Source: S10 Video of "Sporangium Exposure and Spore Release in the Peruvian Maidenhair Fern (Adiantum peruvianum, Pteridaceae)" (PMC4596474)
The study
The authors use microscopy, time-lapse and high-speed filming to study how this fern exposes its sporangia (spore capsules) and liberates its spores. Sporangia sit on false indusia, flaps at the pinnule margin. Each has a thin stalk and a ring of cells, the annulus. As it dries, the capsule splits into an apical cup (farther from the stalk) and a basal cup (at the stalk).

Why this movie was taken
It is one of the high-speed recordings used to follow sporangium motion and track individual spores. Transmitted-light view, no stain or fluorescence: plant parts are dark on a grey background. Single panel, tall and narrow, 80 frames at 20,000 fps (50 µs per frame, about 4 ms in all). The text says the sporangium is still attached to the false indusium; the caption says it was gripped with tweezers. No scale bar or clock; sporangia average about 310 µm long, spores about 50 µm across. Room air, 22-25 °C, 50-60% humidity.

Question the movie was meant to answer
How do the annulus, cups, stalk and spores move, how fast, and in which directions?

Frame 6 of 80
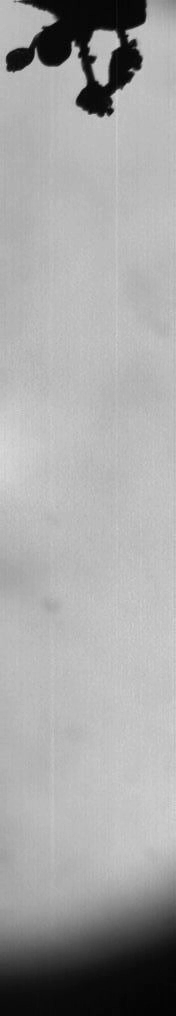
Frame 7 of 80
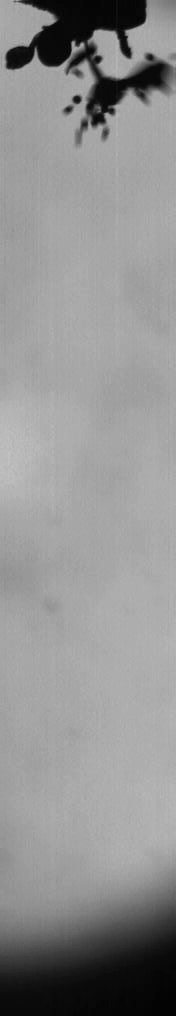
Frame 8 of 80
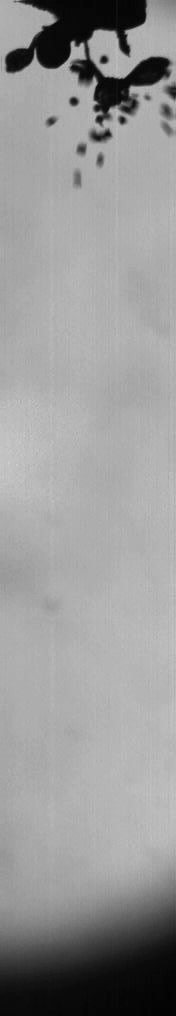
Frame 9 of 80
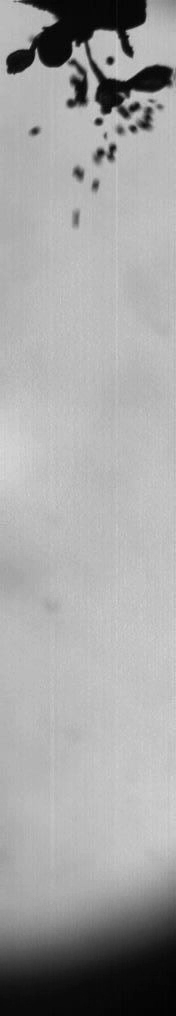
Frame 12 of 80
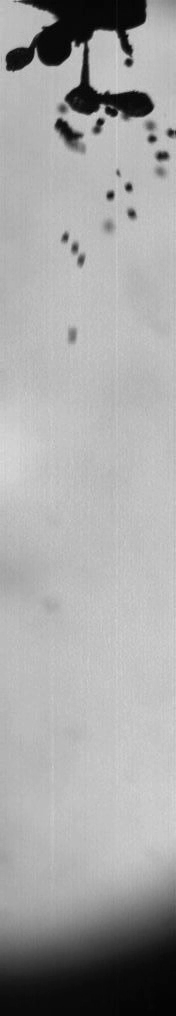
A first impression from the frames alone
The fastest spore traces back to the basal clump, not to the swinging apical cup. Frames: the leading spore flies almost straight at about 5 m/s. Its path, run back one or two steps, meets the stalk-side edge of the lumpy mass of frame 6. The blurred lobe in frame 7 is on the other side, and the basal cup itself has shifted sideways and slightly toward the false indusium. Established: in the usual fern catapult the apical cup carries most spores and throws them along its swing. Inference: either the apical cup swept over the outer side of the basal cup and rebounded within one 50 µs step, or spores stuck to the basal cup were launched by a kick or slap of that cup. The second route would be an extra launch mechanism.

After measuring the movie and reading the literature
Fern recoil can also hurl basal-cup spores
When this fern's spore capsule snaps, the quickest spore that stays in view traces back to the stalk-side half and not the swinging half, which fits a recoil launch the authors already describe; in the three other movies measured, the quickest spore came from the swinging side.

What speaks against a general claim comes first: of four movies measured, the fastest in-view spore traces to the basal side in one, S10. In S7, S9 and S11 it traces to the swinging apical side. The kick itself is not seen in S10 and cannot be tested at 20,000 fps from one angle.

A fern sporangium snaps shut when water in its annulus cavitates, and the arm carrying the apical cup is the known catapult. In S10 the lead spore moves about 40 px per 50 µs, slowing gently, or 4.2-4.8 m/s depending on scale. Run back, its path meets the stalk-side edge of the basal clump at the onset of motion. The swinging arm is at least 33 px away. The same method, used on leaders of three other movies, points to the apical side, so it can tell the two apart. Still, the view is only 176 px wide. Spores thrown to the right leave almost at once, and their blur of up to 13 px nearly matches the lead's 13-16. The lead spore is the fastest in view, not proven the fastest of the event.

S7, at 100,000 fps, offers one comparable case. A spore is out beside the basal cup, opposite the swing, by 20 µs, at about 70% of the leading apical-side spore's speed. That speed rests on one step. The arm has not finished and never crosses the basal cup there or in S8, which argues against a slap by the apical cup. In S11 a measured basal-cloud spore is slow, about 25% of the leader.

Recoil of the basal cup is the best explanation, but it is inferred. The cup's average movement in S10 is under 1 m/s and not along the spore's path, so a faster rotation or rebound between frames is needed. The S7 basal edge jumps outward and back, but the leaving spore could itself make that bulge. Depth motion, a collision, or a start among debris on the stalk remain possible.

The paper (PMC4596474) already has the main idea: spores stick to both cups and recoil shakes out the basal ones. It measures one in this same movie, spore 5, at 3.1 m/s and about 6300 g (Fig 7D). The lead is its spore 4, whose origin it does not give. What is left as new is the apparent basal origin of spore 4 and one early basal-side spore in S7, visible but unlabelled in Fig 7B. The 'extra launch mechanism' is therefore essentially the authors' own, and this is a small refinement.

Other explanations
1. Apical cup sweeps over the basal cup, launches spores and rebounds: about 5%. For: S10's 50 µs gap cannot exclude it. Against: in S7 and S8 the arm goes about halfway, bounces and never crosses the basal cup; the S7 basal-side spore is out by 20 µs.

2. Lead spore came from the apical cup and only projects onto the clump: about 8%. Against: it would need at least 33-42 px of sideways travel within part of a frame and then only about 1.2 px/frame sideways. A collision or motion in depth could do this; one view cannot exclude it.

3. Lead spore came from spores or debris on the stalk or false indusium: about 7%. For: lumps on the stalk in frame 6 are gone by frame 8 and a tumbling fragment leaves there; Fig 8B shows such fragments carrying spores. Against: it would have to start higher up and travel faster before frame 7 than it does afterwards.

4. Splice, drift or compression artefact: under 2%. Track steps are smooth and static structures stay put.

For the cause alone: air drag or entrainment by the swinging arm, or a release of local stress in the basal wall, was not tested.

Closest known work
PMC4596474 (opened; the source, and the nearest): same species, same movie, same recoil launch from the basal cup, with one basal spore measured. Left as new: the basal-side origin of spore 4 in S10, and one early, fast basal-side spore in S7.
PMC4959704 (opened; review of shooting mechanisms): repeats the Adiantum peruvianum numbers and the cavitation catapult; nothing on basal-cup launch in the passages read.
PMC9100820 (search listing only, not opened): Pteris sporangium development.
Six searches found no other openly licensed paper on basal-cup launch. Noblin, Ingold, King and Schneller were seen only as cited by the source.

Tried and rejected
'Fastest spore is basal' as a rule: rejected, leaders are apical in S7, S9 and S11. Apical cup crossing the basal cup: not seen in S7, S8 or S9. S7 basal-edge jump as direct proof of a kick: rejected, the departing spore itself could make the bulge. Clump centroid in a check was invalid (mask included the dark floor) and was replaced in a check. Automatic tracking of S11 right-hand spores in a check failed; a check gave about 3 px per frame for one basal-cloud spore.

